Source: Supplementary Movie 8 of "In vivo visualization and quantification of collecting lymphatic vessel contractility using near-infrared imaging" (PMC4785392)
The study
The authors develop a way to film and measure the pumping of collecting lymphatic vessels in living, anaesthetised mice, and test it with compounds that may alter contractility.

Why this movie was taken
It is one of a set in which vehicle (0.1% DMSO) or prostaglandin F2α at 1, 10 or 60 µmol/L is put on the vessel; this one is 60 µmol/L. The flank skin is opened to expose the vessel, and the near-infrared tracer P20D680 is infused into the inguinal lymph node. The tracer fills the inside of the vessel, which is the bright band in this single greyscale panel. At 2 min on the printed clock, 40 µL of the drug is dropped onto the vessel; filming continues to about 8 min. Stereomicroscope, 63× magnification, acquired at 2.5 frames/s, shown at 30× normal speed. Scale bar 200 µm. The mouse strain for this movie is not stated.

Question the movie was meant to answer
Do the vessel's width, brightness or rhythmic contractions differ before and after the drug is added, and if so, how and when?

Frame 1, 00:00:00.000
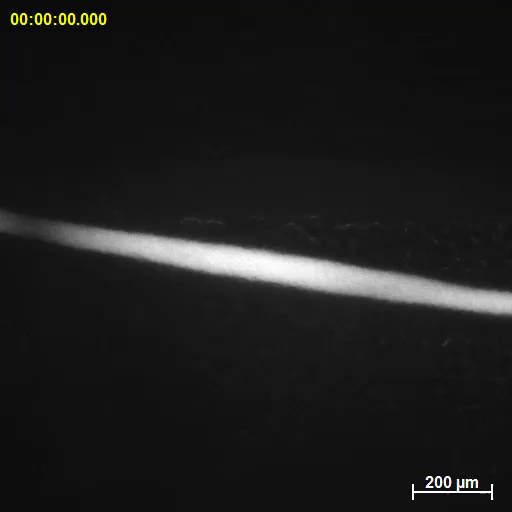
This collecting lymphatic carries lymph onward from the inguinal node by pumping itself. Its wall is a thin endothelium wrapped in lymphatic muscle. In collecting vessels generally, pacemaking in the muscle triggers action potentials, calcium enters, and a brief squeeze spreads from cell to cell; one-way valves divide the vessel into segments, so each squeeze pushes lymph forward and the segment refills as the muscle relaxes. Resting tone sets the width between beats, while stretch and endothelial nitric oxide adjust the rhythm. Prostaglandin F2α will test this machinery: its FP receptor usually signals through Gq to release calcium and, with Rho kinase, tighten smooth muscle, so it could raise tone, change beat rate, or do both.

Now, before the drug, the vessel is open and full: P20D680 fills an unbroken lumen about 85–90 µm across at its widest, narrowing to about 55 µm toward either end. That fits a segment filled or filling between beats, though one frame cannot give the phase or show that it pumps. The narrower ends might lie near valves, but no leaflets are visible. The dimmer end probably holds a thinner tracer column or lies deeper. The dark surroundings show little tracer leaking out, so brightness should mostly follow how much lymph the lumen holds.

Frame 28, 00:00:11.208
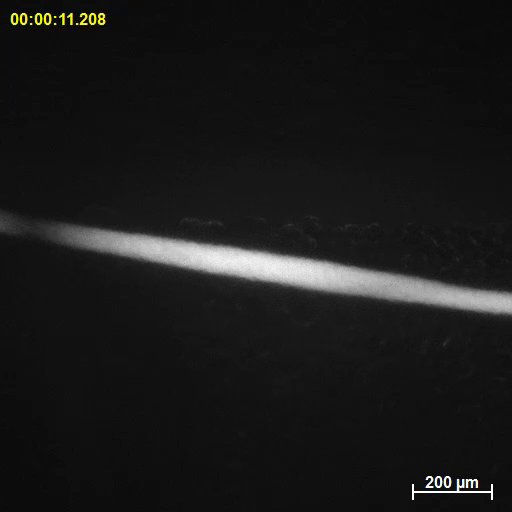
The vessel is pumping spontaneously before any drug: the segment fills, then its muscle appears to squeeze it. Over about the first 5.6 s the lumen widens most beside the dim end, from roughly 60 to 80 µm, so the opening frame caught it still filling, at least there. It then stays wide until at least 8.8 s, a diastolic pause. By 11.2 s the segment has narrowed along much of its length, back to about 65 µm near that end and slightly slimmer in the middle than at the start. A 2.4 s narrowing after a long plateau fits a phasic contraction, though this frame may show the squeeze or early refilling.

As it filled, the segment bulged against a dim waist, strengthening the case for a valve there; flow direction remains unclear. Its middle also dimmed while staying wide, so, contrary to my first note, brightness does not simply track volume; tracer-poor lymph may have mixed in.

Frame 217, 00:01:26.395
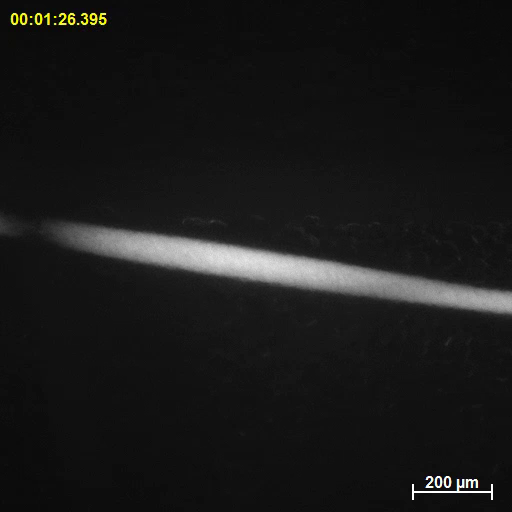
The undrugged pump beats steadily, and its cycles now separate squeeze from refill. Six more squeezes follow the first, near 0:21, 0:31, 0:41, 0:53, 1:07 and 1:20. The intervals lengthen from about 10 s to 12-13 s, so the resting rate drifts from 6 to about 5 per minute without any drug. In the last cycle the segment stays wide until 1:18.4, narrows within 1.6 s, then takes roughly 3-4 s to regain most of its width. It now rests in diastole, about 76 µm wide beside the waist and 85 µm mid-segment.

Tracer starts to bridge the waist during each squeeze and is brightest there about a second after the lumen is narrowest, then thins to a nearly dark gap through diastole. That fits a valve opening in systole and closing in diastole, with lymph probably ejected toward the dim end, though no leaflets or moving particles prove it. Refilling shows first at the far, bright end, which is already bulging while the wall beside the waist is still narrow. This also suits lymph arriving from that end.

Tracer along the segment brightens late in the squeeze, peaks as refilling begins, then fades while the lumen stays wide. Incoming lymph may carry the tracer, with later dilution; movement relative to focus could contribute.

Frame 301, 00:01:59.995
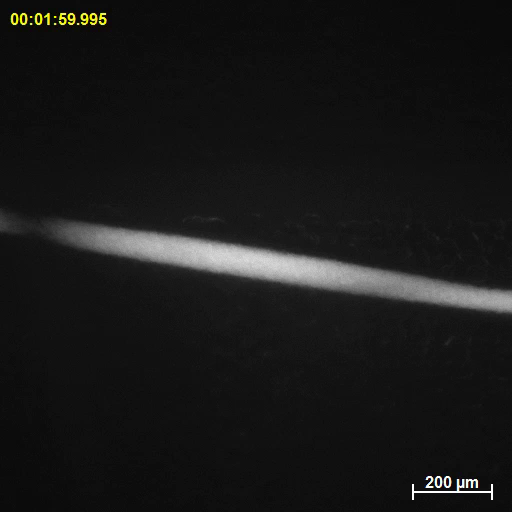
The muscle pump completes more undrugged beats and is now late in refilling, so this is the baseline against which PGF2α must be judged. Squeezes come near 1:32, 1:44 and 1:56, 12 s apart, so the pump is holding about 5 beats per minute.

In the last beat the segment keeps its diastolic width until about 1:54.4, then its muscle shortens within 1.6 s. Beside the waist the lumen falls from nearly 80 to about 65 µm and mid-segment from about 86 to 74 µm, but the far end narrows by only a few micrometres. The squeeze is therefore strongest toward the presumed outlet. Muscle coverage or load may differ along the wall, though the frames cannot show either.

By now the region beside the waist has relaxed to roughly 73 µm, not quite its previous resting width; this reflects phase rather than added tone. Tracer again bridges the waist around the squeeze and thins as the segment refills, as a closing valve would produce. The drug is due at this moment, but no response is visible yet.

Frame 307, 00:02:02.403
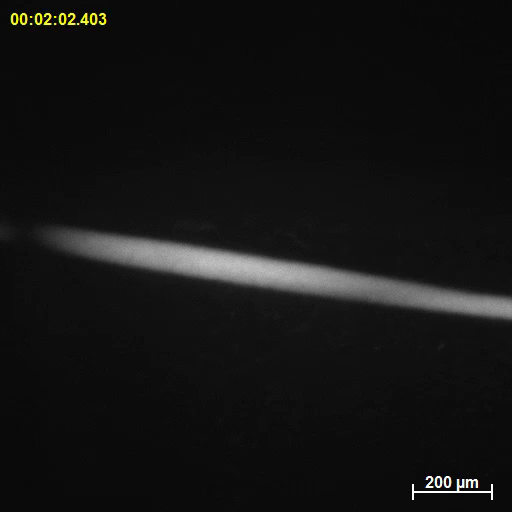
The drug drop appears to land during this interval, but the lymphatic muscle shows no clear response yet. The segment stays in late filling or early diastole, about 75 µm wide beside the waist and a little over 80 µm mid-segment, and the waist remains a dark gap, as expected if the presumed outlet valve is still shut. The tracer signal falls sharply within 0.8 s and largely returns by 2:02.4 while the lumen keeps its width; the pipette or falling liquid probably blocked the light, so this is not lymph being expelled.

The whole vessel moves sideways by nearly 20 µm and the tissue detail beside it softens, consistent with a new fluid layer, so brightness before and after the drop is not directly comparable. PGF2α must still diffuse through the outer tissue to the muscle and activate its receptors, probably over seconds. With a baseline cycle of 11–12 s, the next squeeze is not yet due, so its absence says nothing about rhythm.

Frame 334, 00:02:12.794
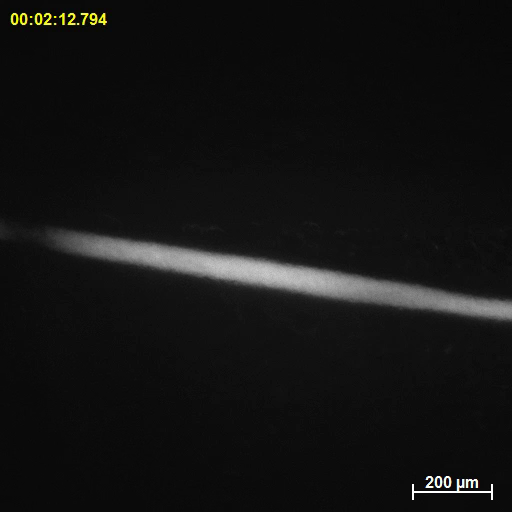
The first post-drug squeeze arrives on schedule, but the muscle then fails to relax fully, the first sign that PGF2α is tightening the wall. The segment stays wide through 2:06.4, then narrows by 2:08.0, about 12 s after the last squeeze, so the pacemaker had not yet sped up. Before the drug, refilling took 3–4 s; now, nearly 5 s later, the lumen is still only about 70–75 µm mid-segment and 60 µm beside the waist, against roughly 85 and 75 µm before.

At 2:11.2 the segment looks slightly fuller and dimmer; now it is brighter, with tracer faintly bridging the waist again. That could be a small, early second squeeze after partial refilling, but the change is slight. Added tone, faster beating or both could hold the lumen narrow, probably through Gq calcium release and Rho kinase. The lumen's edge also becomes finely ragged, but this began before the narrowing as tissue detail sharpened, so focus may explain it.

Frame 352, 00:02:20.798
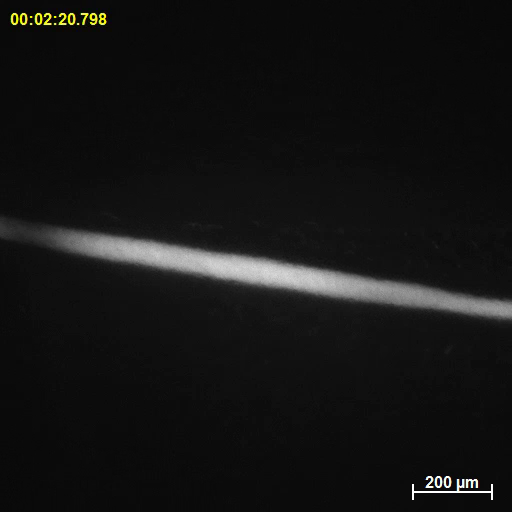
The lymphatic muscle stays constricted through what should have been a full diastole, which strengthens the case that PGF2α has raised its tone. About 12 s after the squeeze near 2:08, a period that before the drug contained several seconds at full width, the mid-segment is never seen wider than about 75-77 µm, against roughly 85 µm at baseline.

The pump has not locked shut; it beats faster and from a narrower lumen. Tracer rises at 2:12.8, 2:16.8 and now 2:20.8, about 4 s apart, two to three times the undrugged rate. Calcium raised through Gq could both hold the wall tight and depolarise the pacemaker sooner.

The last pulse is a real change in calibre. From 2:15 to 2:19.2 the lumen beside the waist narrows from about 68 to 58 µm, then reopens to about 69 µm by 2:20.8 as tracer brightens and bridges the waist. So muscle probably squeezes and relaxes here, with each refill cut short by the next beat. The narrowing now takes about 4 s instead of 1.6 s, and tracer rises together with the refill, so lymph pushed in by a neighbouring segment could contribute.

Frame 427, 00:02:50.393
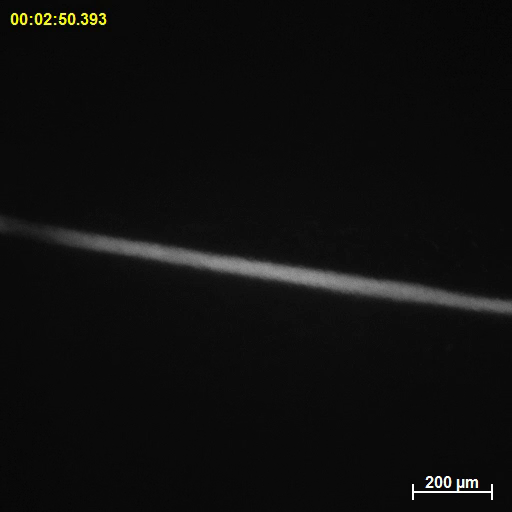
PGF2α drives the lymphatic muscle into a deep constriction, reached in steps while the pump beats fast. Between 2:21 and 2:41 the segment repeatedly squeezes and refills about every 4-6 s, roughly twice the undrugged rate. Mid-segment it falls from about 77 to 66 µm, reopens to 74, falls to 59, reopens to 70, falls to 62, and reopens only to 68 µm. Each refill stops short of the last, so rising tone takes over the diastolic reserve that a stroke needs. Calcium entry or release plus Rho kinase could hold the wall; ROCK is known to raise tone in rat lymphatics without raising resting calcium [PMC3978029]. Reduced inflow could contribute.

By now the mid-segment is only about 50 µm wide, against about 86 µm in undrugged diastole, and beside the waist it is 45-50 µm, below the 65 µm reached at the peak of a baseline squeeze. Over the last 10 s width changes by only a few micrometres, yet tracer still pulses, peaking near 2:43-2:45 and again near 2:50. The fast rhythm therefore outlasts the large strokes, slowing slightly to about 6 s.

Tracer is also dimmer. A narrower lumen holds a thinner column, roughly a third of its resting cross-section if round, so lymph has probably been pushed out.

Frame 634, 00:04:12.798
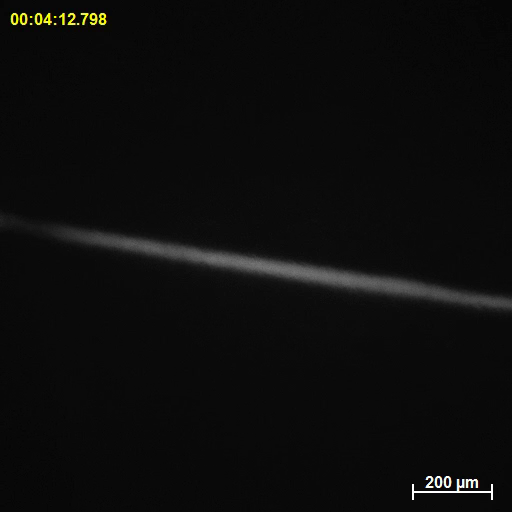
PGF2α still holds the lymphatic muscle in strong tonic constriction more than two minutes after the drop, but the pacemaker has not been silenced. The mid-segment is about 45-50 µm wide, little changed from 2:50 and far below 85 µm in undrugged diastole. Such a long hold is probably maintained by Rho-kinase-dependent calcium sensitisation as well as raised calcium.

The fast early rhythm has given way to a slower, regular one. Tracer pulses arrive near 2:58, then after one long gap near 3:10, and from there about every 9 s, close to 7 per minute. That is a little above the undrugged 5-6. In the latest cycle tracer brightens along the segment and across the waist by 4:04.8, fades slowly to about 4:10, then brightens again by 4:12.8. Quick brightening and slow fading resemble the undrugged beat, but width changes by only a few micrometres and is slightly greater when the tracer is bright. Any local stroke is small, and pulses arriving from neighbouring segments remain possible.

Even at its peak the tracer is dimmer than at 2:50, more than the slight narrowing explains; washout, bleaching or focus may contribute.

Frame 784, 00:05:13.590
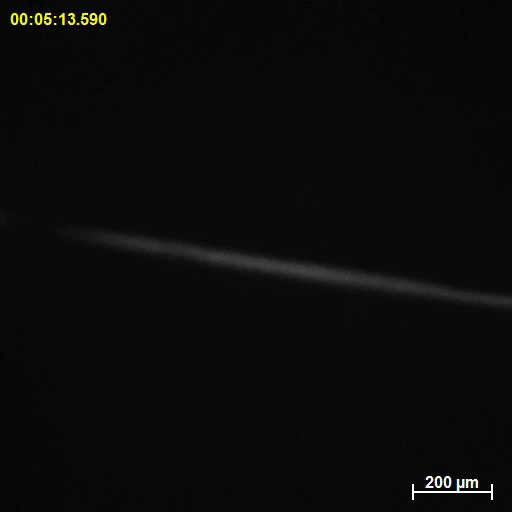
PGF2α still holds the lymphatic muscle in tonic constriction more than three minutes after the drop, with no sign of relaxation. The mid-segment stays at about half its undrugged diastolic width and never refills to it. Such a long hold suggests continued receptor signalling, with Rho kinase keeping myosin active.

Weak rhythmic activity persists but slows: tracer rises come about 10-14 s apart after the regular 9 s of the previous minute, so the pace is back near or just below the undrugged rate. In the last cycle tracer fades from 5:02 to about 5:12.8, then begins to brighten. During that fade, near 5:06-5:09, the segment slims by about 5 µm, and as it does so the tracer beyond the waist brightens although the waist itself stays dark. That could be a slow, weak local squeeze, or the next segment filling on its own schedule.

The new pulse brings no visible squeeze, and tracer does not clearly bridge the waist. Tracer looks much dimmer than at 4:12, but this frame sits near the bottom of a pulse; compared peak to peak, the loss since then is only about a quarter. Dilution, poor resupply or bleaching could each explain it; the tissue outside does not brighten as it would with a large leak.

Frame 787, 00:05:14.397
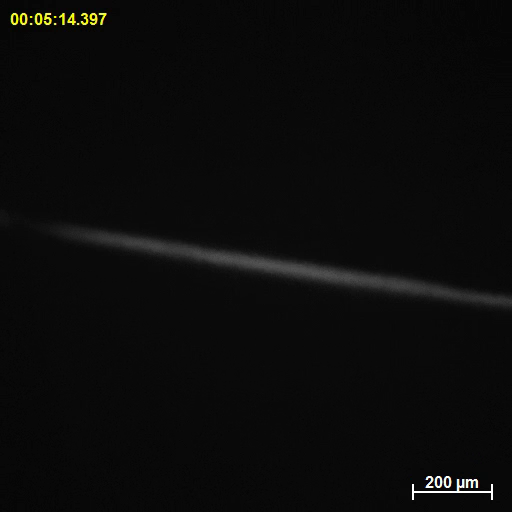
The pulse that began after 5:12.0 is still building, and it now reaches the waist while PGF2α keeps the lymphatic muscle clamped down. In 0.8 s the tracer brightens along the segment, most clearly toward the dim end, where its visible column lengthens by roughly 60 µm and a faint thread leads toward the signal beyond the waist. My last note, which found no clear bridging, caught this pulse too early.

This favours tracer-bearing lymph being pushed toward the presumed outlet, as in the undrugged squeezes, although general brightening could also make a thin, faint column newly visible. The mid-segment stays about 40–45 µm wide, with no resolvable narrowing. The pump may be making a very small stroke on top of its high tone, or a stronger upstream segment may be driving lymph through this one as a stiff conduit. Either way, the vessel remains open and some lymph probably still moves.

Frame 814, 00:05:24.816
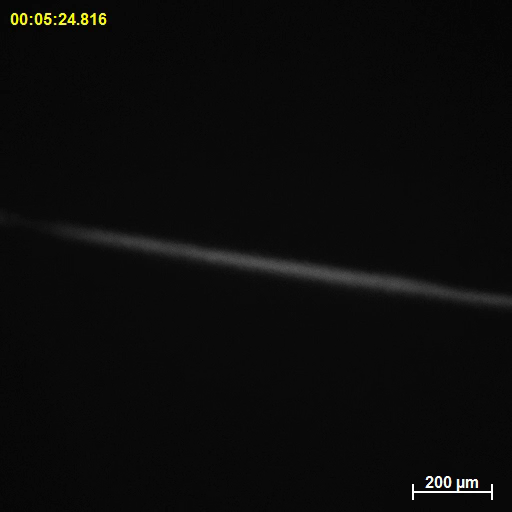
The vessel now completes one full weak cycle under PGF2α, showing that a regular rhythm survives although the muscle stays clamped. The last pulse peaks near 5:16.0, when tracer bridges the waist, then fades gradually until 5:21.6-5:23.2 as the waist becomes a gap again. The next pulse rises within 1.6 s and again sends a thin tracer thread across the waist. Rise to rise takes about 10 s, or 6 per minute, within the undrugged range. If these are beats, the drug's lasting effect at this stage is on tone and stroke size rather than frequency.

The mid-segment stays close to 45 µm throughout, with no clear squeeze or refill. Fast brightening and slow fading, with the waist opening and closing in step, resemble the baseline beat. But brightening without narrowing means tracer-bearing lymph may be entering from a neighbouring segment that still pumps, so the pacemaker could lie there rather than in this wall.

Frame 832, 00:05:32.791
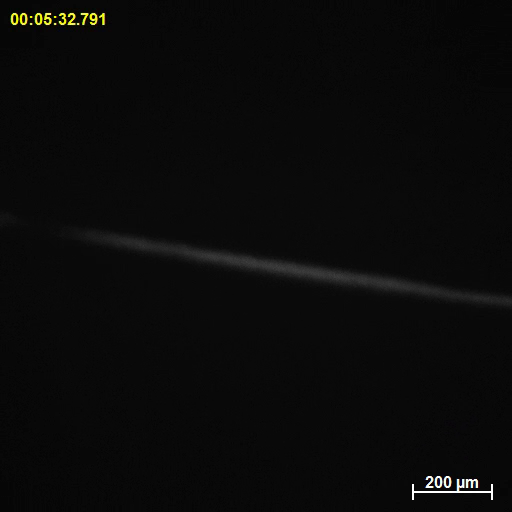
The second weak pulse now runs down while PGF2α keeps the lymphatic muscle clamped, and this time the segment itself tightens a little as the tracer leaves. Tracer holds near its peak until about 5:26.4, then fades steadily for roughly 6 s. The thread across the waist thins to a gap, consistent with a presumed outlet valve closing or too little tracer remaining there to see. The next rise is due near 5:34 if the 10 s interval holds.

Width holds until about 5:30.4, then the whole visible segment slims by about 5 µm within 2.4 s. As it does so, the signal beyond the waist roughly doubles although the waist stays dark. This could be a weak local squeeze passing a little lymph onward through a column too thin to see, much gentler than an undrugged stroke. It could equally be passive run-off after a pulse from a neighbour, with the next segment filling by itself. Either way the muscle shows no sign of relaxing.

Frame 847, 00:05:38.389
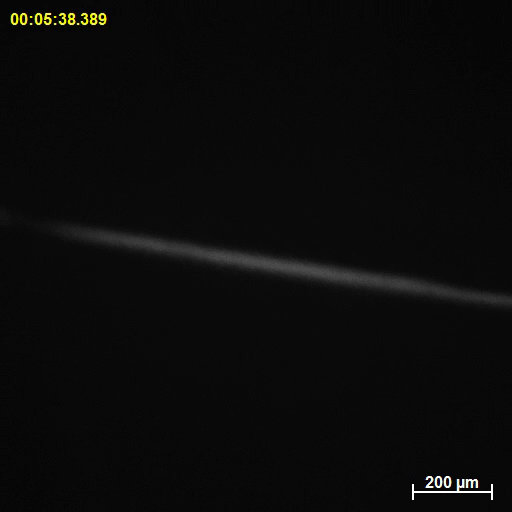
A third weak pulse now enters the segment while PGF2α still clamps its muscle, so the rhythm persists but arrives later than I predicted. Tracer keeps fading until about 5:36.8, then brightens along the segment by 5:37.6 and more strongly by 5:38.4. Measured from the previous rise near 5:24, the gap is about 14 s against 10 s before, or 4-6 per minute. That spans the undrugged rate; two intervals cannot show whether the pacemaker is slowing or merely varying.

The mid-segment brightens before the tracer column visibly lengthens toward the waist, by roughly 60 µm, where a faint thread reappears. This fits lymph moving toward the presumed outlet, although a dim end would also cross visibility last. The lumen regains the few micrometres it had lost as it brightens, back to about 45 µm, with no squeeze during the rise. That suits either a still-pumping neighbour pushing lymph through this stiff segment or local muscle easing slightly after a weak squeeze.

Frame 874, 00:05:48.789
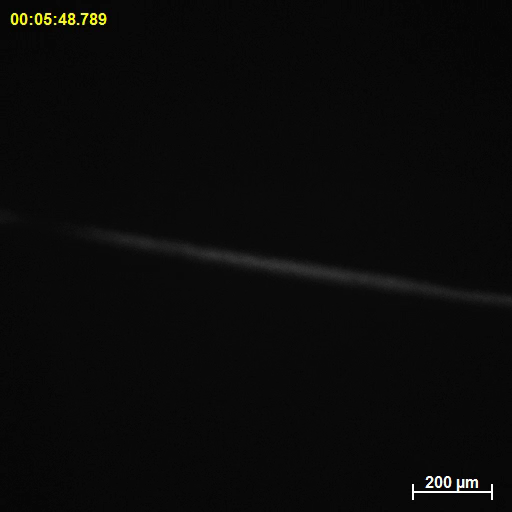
The third weak pulse peaks and drains away while PGF2α still clamps the lymphatic muscle, and late in the fade the segment tightens slightly. Tracer is brightest near 5:40.0, when a faint thread again reaches the waist, then fades along the whole segment for almost 9 s, leaving a gap there. No new rise has begun about 11 s after the last one; slowing remains unproven.

Width holds until about 5:45.6 although tracer has already lost a third of its brightness, so the early fade is not narrowing. Then the segment slims by about 5 µm within 3 s, while the signal beyond the waist, which had fallen to a low near 5:44.8, doubles. The same pairing followed the previous pulse. It fits a slow, weak local squeeze moving a little lymph onward, though the next segment could be filling by itself. This opposite change across the waist argues against bleaching or a general focus loss as the cause of the fade.

An undrugged squeeze takes 1.6 s and brightens the tracer; this one is slower, shallower and dims it. Tracer-poor lymph may be replacing the pulse, or the lumen may be flattening in depth, which this view cannot show.

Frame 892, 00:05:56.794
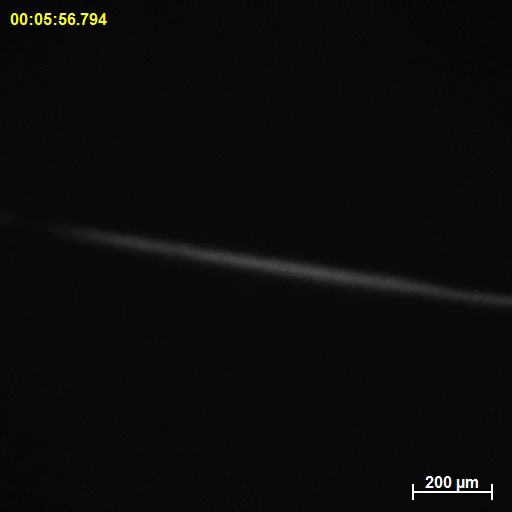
The fourth weak pulse arrives and is already running down while PGF2α keeps the lymphatic muscle clamped, and a brief narrowing suggests the wall can still twitch. Tracer dims until about 5:50.4, brightens within 1.6 s, peaks near 5:53.6-5:54.4 and is fading again by 5:56.8. Successive rise-to-rise gaps are about 10, 14 and 14 s, so the rhythm may be lengthening to a little below the undrugged rate, though three intervals could still be normal variation.

The mid-segment widens from about 45 to 54 µm as the pulse fills it, more than in the earlier pulses, then narrows to about 47 µm between 5:54.4 and 5:56.8. The column reaches toward the waist but never clearly bridges it, and tracer beyond is at its faintest as this segment is fullest. As the segment narrows, the tracer beyond brightens again. Held back at the waist, the pulse probably stretched the stiff wall, which then either recoiled or made a small squeeze. A small squeeze could have sent some lymph on even though no continuous thread is visible; the next segment filling independently would look the same.

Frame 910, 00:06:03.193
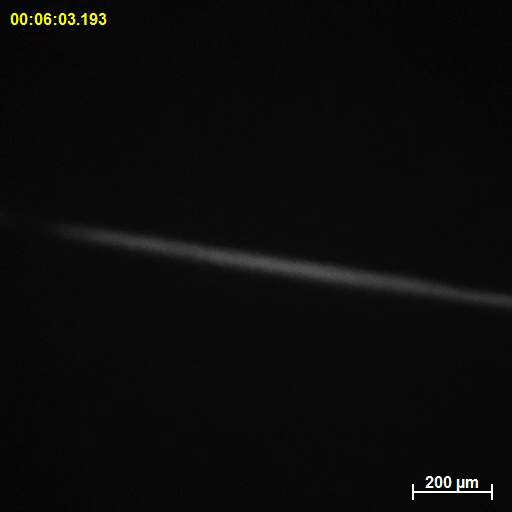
A fifth weak pulse enters the segment while PGF2α still clamps its muscle, and its timing undercuts the slowing I suggested last time. Tracer drains until about 6:01.6, rises only slightly by 6:02.4, then brightens sharply along the whole visible segment within 0.8 s. The gap since the previous rise is about 11 s, after 10, 14 and 14 s. The average is therefore close to 5 per minute, and a varying pacemaker near its undrugged rate explains this better than progressive slowing.

The lumen makes no squeeze: the mid-segment widens by only a few micrometres as it brightens, to roughly 50 µm, and does not refill to its undrugged width. With no visible travelling front, lymph pushed rapidly from a neighbouring segment may be filling this stiff tube, probably rounding it in depth as much as widening it, but slight relaxation of the local muscle cannot be excluded.

The column extends again toward the waist without clearly bridging it, so this pulse shows no onward transport so far, although it may still be building.

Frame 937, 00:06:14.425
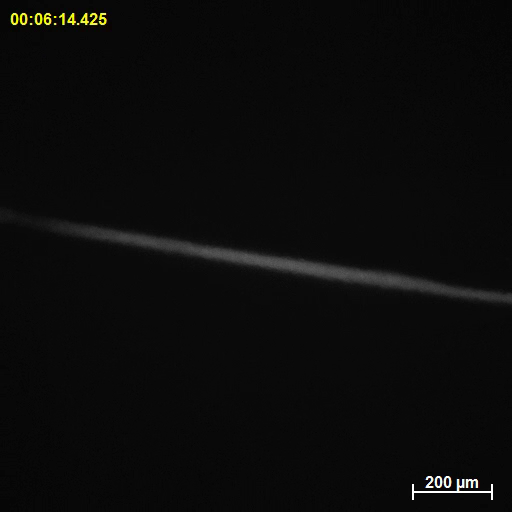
A sixth weak pulse moves through the segment while PGF2α keeps its muscle clamped, and it comes early, which further weakens the idea of a slowing pacemaker. The fifth pulse peaks mid-segment near 6:04, at the waist near 6:04.8 and beyond it near 6:05.6, so my last note caught it before any sign of onward movement. That order fits lymph passing toward and across the presumed outlet. It fades by 6:08.8 and the waist stays faint at 6:11.2. Tracer then rises within 1.6 s and now bridges the waist clearly, with stronger signal beyond it. The gap is about 9 s, so intervals now range from roughly 9 to 14 s around the undrugged rate.

The mid-segment is about 40 µm wide and slightly fuller after the rise than at 6:11.2, with no squeeze or large refill, so lymph pushed through from a still-pumping neighbour remains a good guess. Lumen edges sharpened from about 6:08.8, probably from focus, so its slimmer look than at 6:03 is not evidence of added tone.

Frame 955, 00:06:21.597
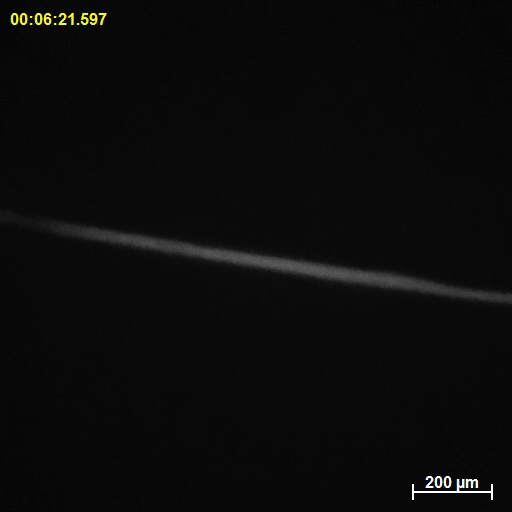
The clamped segment receives a seventh weak pulse soon after the sixth, so the rhythm driving these pulses may now be quickening, though PGF2α still holds the muscle tight. The sixth pulse fades to a low near 6:17.6-6:18.4, with the waist almost a gap. Tracer then begins to return by 6:19.2 and is bright along the segment by 6:20.8-6:21.6, bridging the waist again. The rise-to-rise gap is about 8 s, after 14, 11 and 9 s, or roughly 7 per minute. That is slightly faster than the undrugged rate. A few shortening intervals could still be irregular pacing, or tiny beats from more than one segment.

The mid-segment stays about 40 µm wide without a squeeze or refill, and the tracer fades only a little between these closely spaced pulses. Tone has not eased and any local stroke must be very small. Near the waist the column begins to brighten slightly before the mid-segment, opposite to the order near 5:38, so I would not infer flow direction from this pulse.

